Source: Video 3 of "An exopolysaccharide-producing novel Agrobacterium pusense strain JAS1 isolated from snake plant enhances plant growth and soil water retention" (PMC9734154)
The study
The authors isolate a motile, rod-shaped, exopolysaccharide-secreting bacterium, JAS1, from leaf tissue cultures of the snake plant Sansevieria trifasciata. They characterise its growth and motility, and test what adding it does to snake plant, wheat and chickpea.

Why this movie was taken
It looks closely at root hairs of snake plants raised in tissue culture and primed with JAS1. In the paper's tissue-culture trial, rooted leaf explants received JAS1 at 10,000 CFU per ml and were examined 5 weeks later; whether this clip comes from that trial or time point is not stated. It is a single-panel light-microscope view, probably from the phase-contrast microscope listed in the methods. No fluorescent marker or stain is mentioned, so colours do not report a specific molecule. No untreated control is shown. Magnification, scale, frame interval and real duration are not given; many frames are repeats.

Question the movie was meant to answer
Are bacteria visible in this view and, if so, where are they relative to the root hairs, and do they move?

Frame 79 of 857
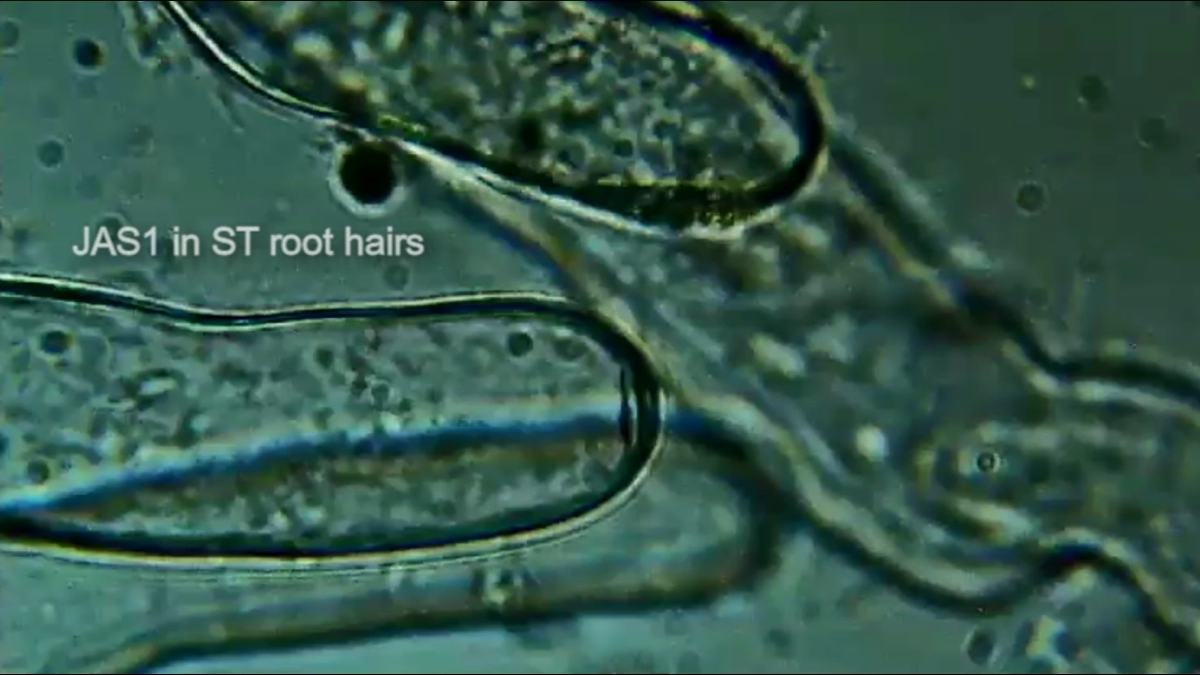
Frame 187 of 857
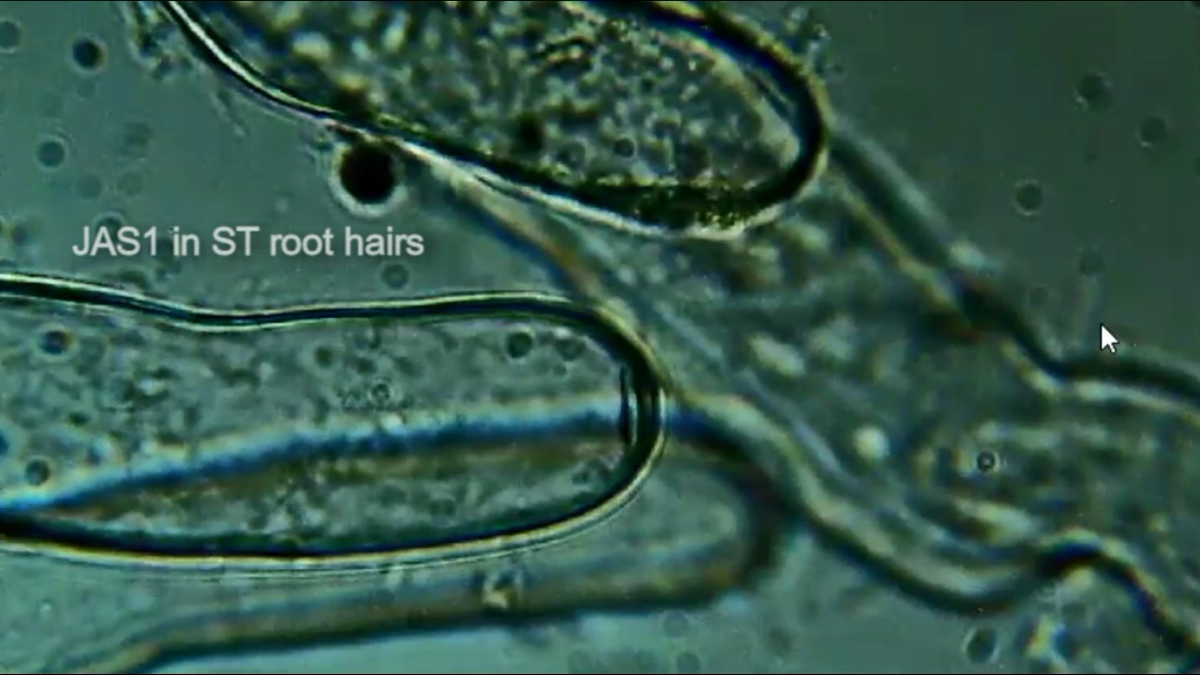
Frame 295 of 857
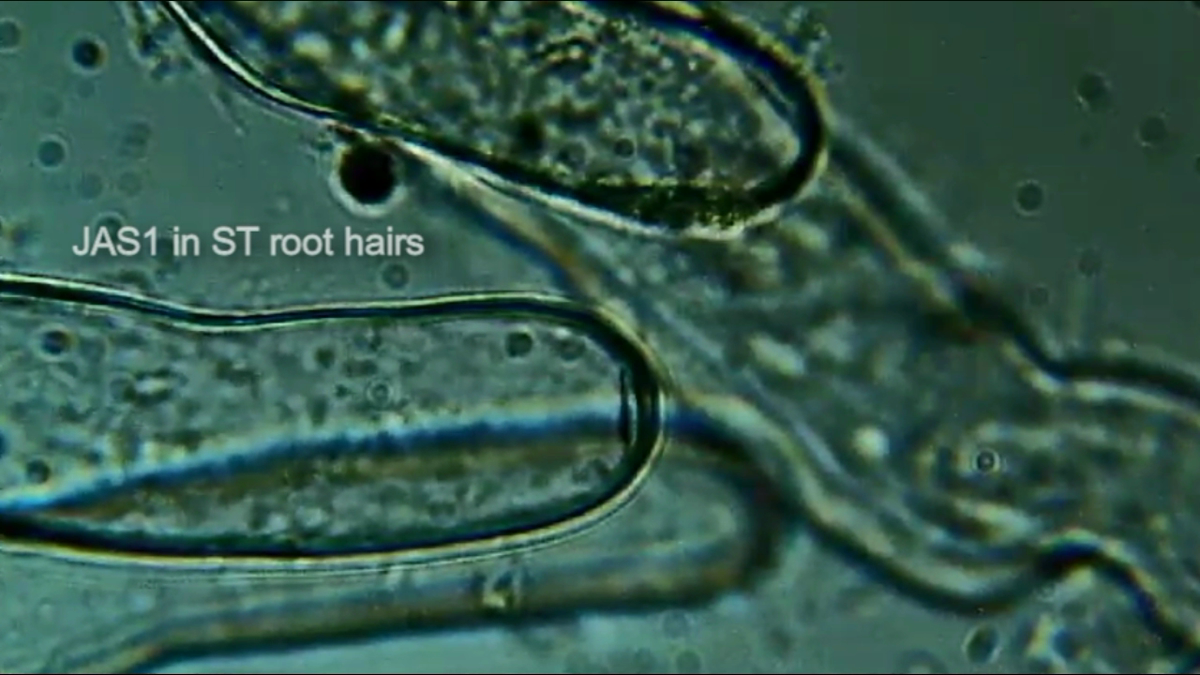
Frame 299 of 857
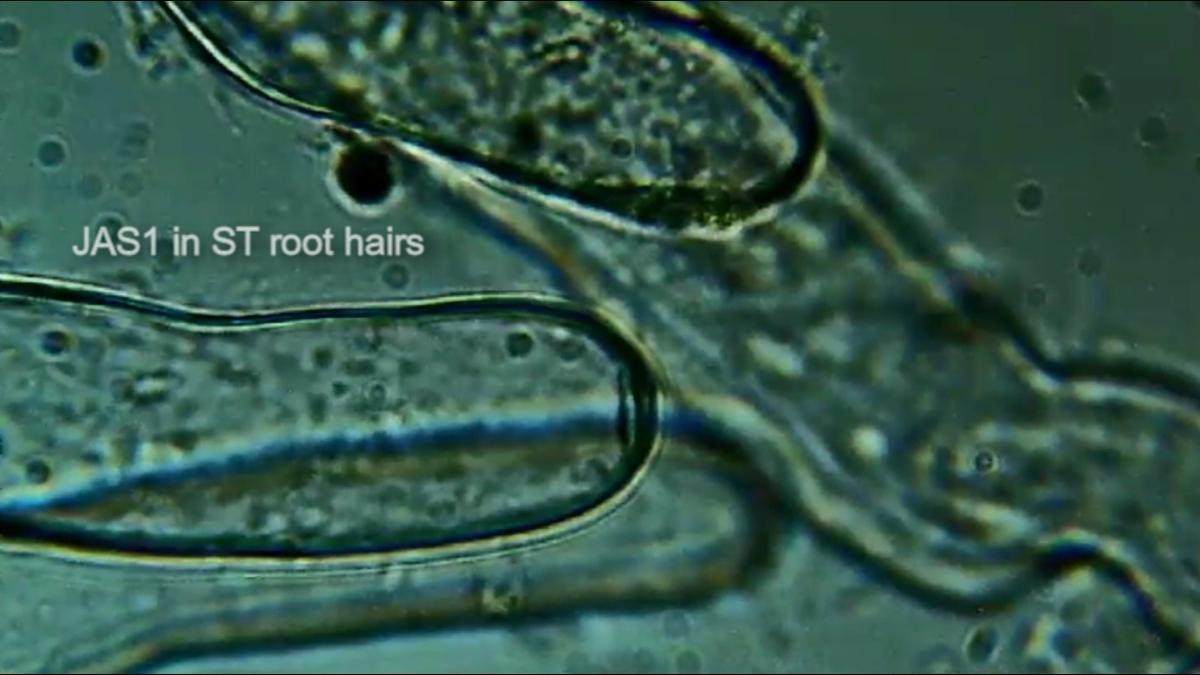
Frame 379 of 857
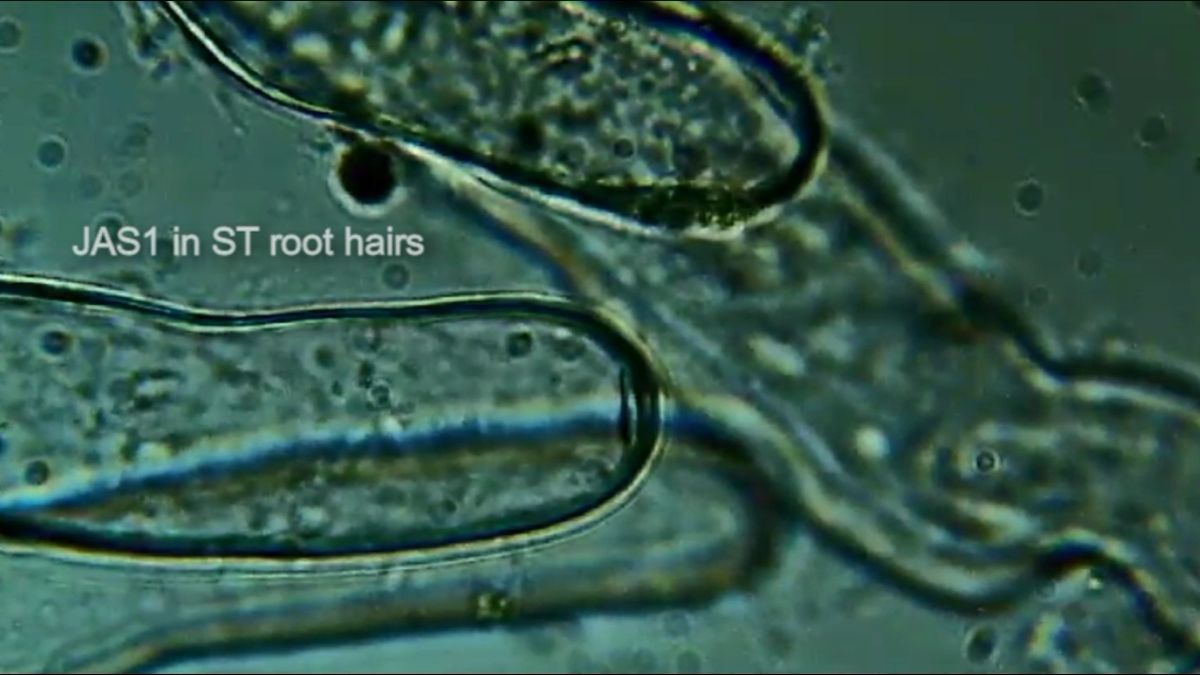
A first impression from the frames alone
Grains stir in one hair only and stop at its wall. Seen: small grains in the middle hair rearrange between images with no shared direction. The upper hair's packed granules and the overlapping hair's coarse bodies keep their pattern while the tissue is nearly still, and most of the surrounding fluid changes little. Established: living root hairs usually show directed organelle streaming, and loose micrometre-sized bodies show Brownian motion. Inference: the middle hair probably has freer contents than its neighbours. It could be a dead or vacuole-rich cell with loose organelles, or it could hold bacteria. Dense packing in the upper hair and blur in the overlapping hair may hide fine motion, and a new image only about every seven frames could hide fast streaming.

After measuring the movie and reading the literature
Grains jiggle in one of three root hairs
In one of three measured snake-plant root hairs in a single clip, small grains jitter without a shared direction while the granules of a sharply focused neighbour stay still; what the grains are, and whether that cell is alive, was not tested.

What is missing comes first. The movie has no viability dye, optical section, tagged bacterium, untreated hair, scale or known frame rate, so grain identity, depth and cause are untested. The count is 1 hair of 3 compared, in 4 of 4 time windows of 1 movie.

In that hair the stirring is real. With tissue nearly still (drift at most 0.25 px), variance over time relative to fixed pattern was 0.13-0.31 in its upper half, against 0.005-0.017 in the upper hair. The two are about equally sharp, and blurring the middle hair still leaves 0.194. Imposed shifts put its change per picture at about 1.8 px; the upper hair's is about 0.4 px, at the noise floor. The overlapping hair gives 0.007-0.028 without the cursor, but it is blurred and its stillness is less certain.

Several measurements cut the other way. The lower half of the same hair gives only 0.007-0.071, partly because a blurred edge crosses it. Some fluid and the lower blurred hair reach comparable or higher ratios. Direction is random in the longest window, but grouping indices of 1.67 and 1.77 appear in two shorter ones; screen-fixed spots can reach 1.77 too. Displacement grows less than linearly in the stricter analysis and near-linearly in the looser one. Random jitter therefore fits, but Brownian motion is not proved.

Two points of the first description fail or narrow. Most specks in the fluid stay within 0.6 px while tissue slides over 70 px, so they are optical dirt and say nothing about the fluid; one group read 2.2 px at a later time, and one of three rings tested over tissue never registered. And motion does not stop cleanly at the wall: it thins just inside the lower wall, while a mobile clump lies outside and sometimes overlies it.

My best reading, at about 60%, is passive motion of loose bodies in a dead, damaged or vacuole-rich hair. Bacteria inside the hair remain at about 25%: the authors say so, but JAS1 is rod-shaped in Video 2 and I saw no rods here. Fig. 5, the figure for this trial, shows only whole roots.

The nearest paper opened, on banana cells, reports jittering particles in clear cells and few in packed ones, and favours bacteria using stains; a grape study agrees. What remains new is only the setting. The clip alone does not show that JAS1 is inside the hair.

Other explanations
1. JAS1 or other bacteria inside the hair: about 25%. For: authors' caption; bacteria in plant cells can look Brownian. Against: no grain was resolved as a rod, though shape was only judged by eye, while JAS1 in Video 2 is plainly rod-shaped; no marker or control. Swimming cannot be excluded at this sampling.
2. Grains in a film above or below the hair: about 10%. For: a clump outside at times overlies the wall, and there is no depth information. Against: the motion map follows the hair outline.
3. Streaming aliased by slow sampling: about 4%. Against: picture-to-picture correlation of 0.96.
4. Compression or focus artefact: about 1% for the stirring in the upper half of the hair (blur and shift controls). Stillness is firm for the upper hair only; in the blurred overlapping hair, motion below about 0.6 px per picture cannot be excluded. Most 'still specks' in the fluid are optical dirt.

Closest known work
Nearest: PMC4038436 (opened): banana tissue, callus and protoplasts with 'Brownian-like' particles inside cells, most in clear cells, fewest in cells packed with inclusions, inducible by cover-glass pressure; read as bacteria after vital staining and persistence under actin drugs. Same: stirring in a clear cell, stillness in a packed one. Left as new: only the setting, one root hair of JAS1-primed snake plant.
PMC7912260 (opened): the same in grape cell cultures; static cells set moving by gentle pressure.
PMC8967353 (opened): survey of over 100 genera including Dracaena, the genus that now holds Sansevieria (established knowledge); leaf bases.
PMC6164190 and PMC8150332 (opened): bacteria in root hairs; the second reports circulation at about 10 micrometres per second, a directed motion not seen here.
PMC5647395 (opened): GFP-tagged endophyte inside root hairs, the proof missing here.
PMC3953408 (opened): directed organelle movement in Arabidopsis root hairs.

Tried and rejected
Compression, drift and blur as causes of the stirring: rejected for the upper half of the middle hair. 'Surrounding fluid changes little' as evidence of still fluid: rejected, because most specks there are screen-fixed. A clean stop of all motion at the wall: not supported. Physical diffusion coefficient: not calculated, no scale or frame rate. Overlapping hair's first-window ratio: contaminated by the cursor, later windows used. Videos 1 and 2 as controls: show only what JAS1 looks like; Video 2's filaments drift, so its ratios were not compared. Not run: masking of fixed specks before tracking, wall profiles at other columns, measured grain shape.

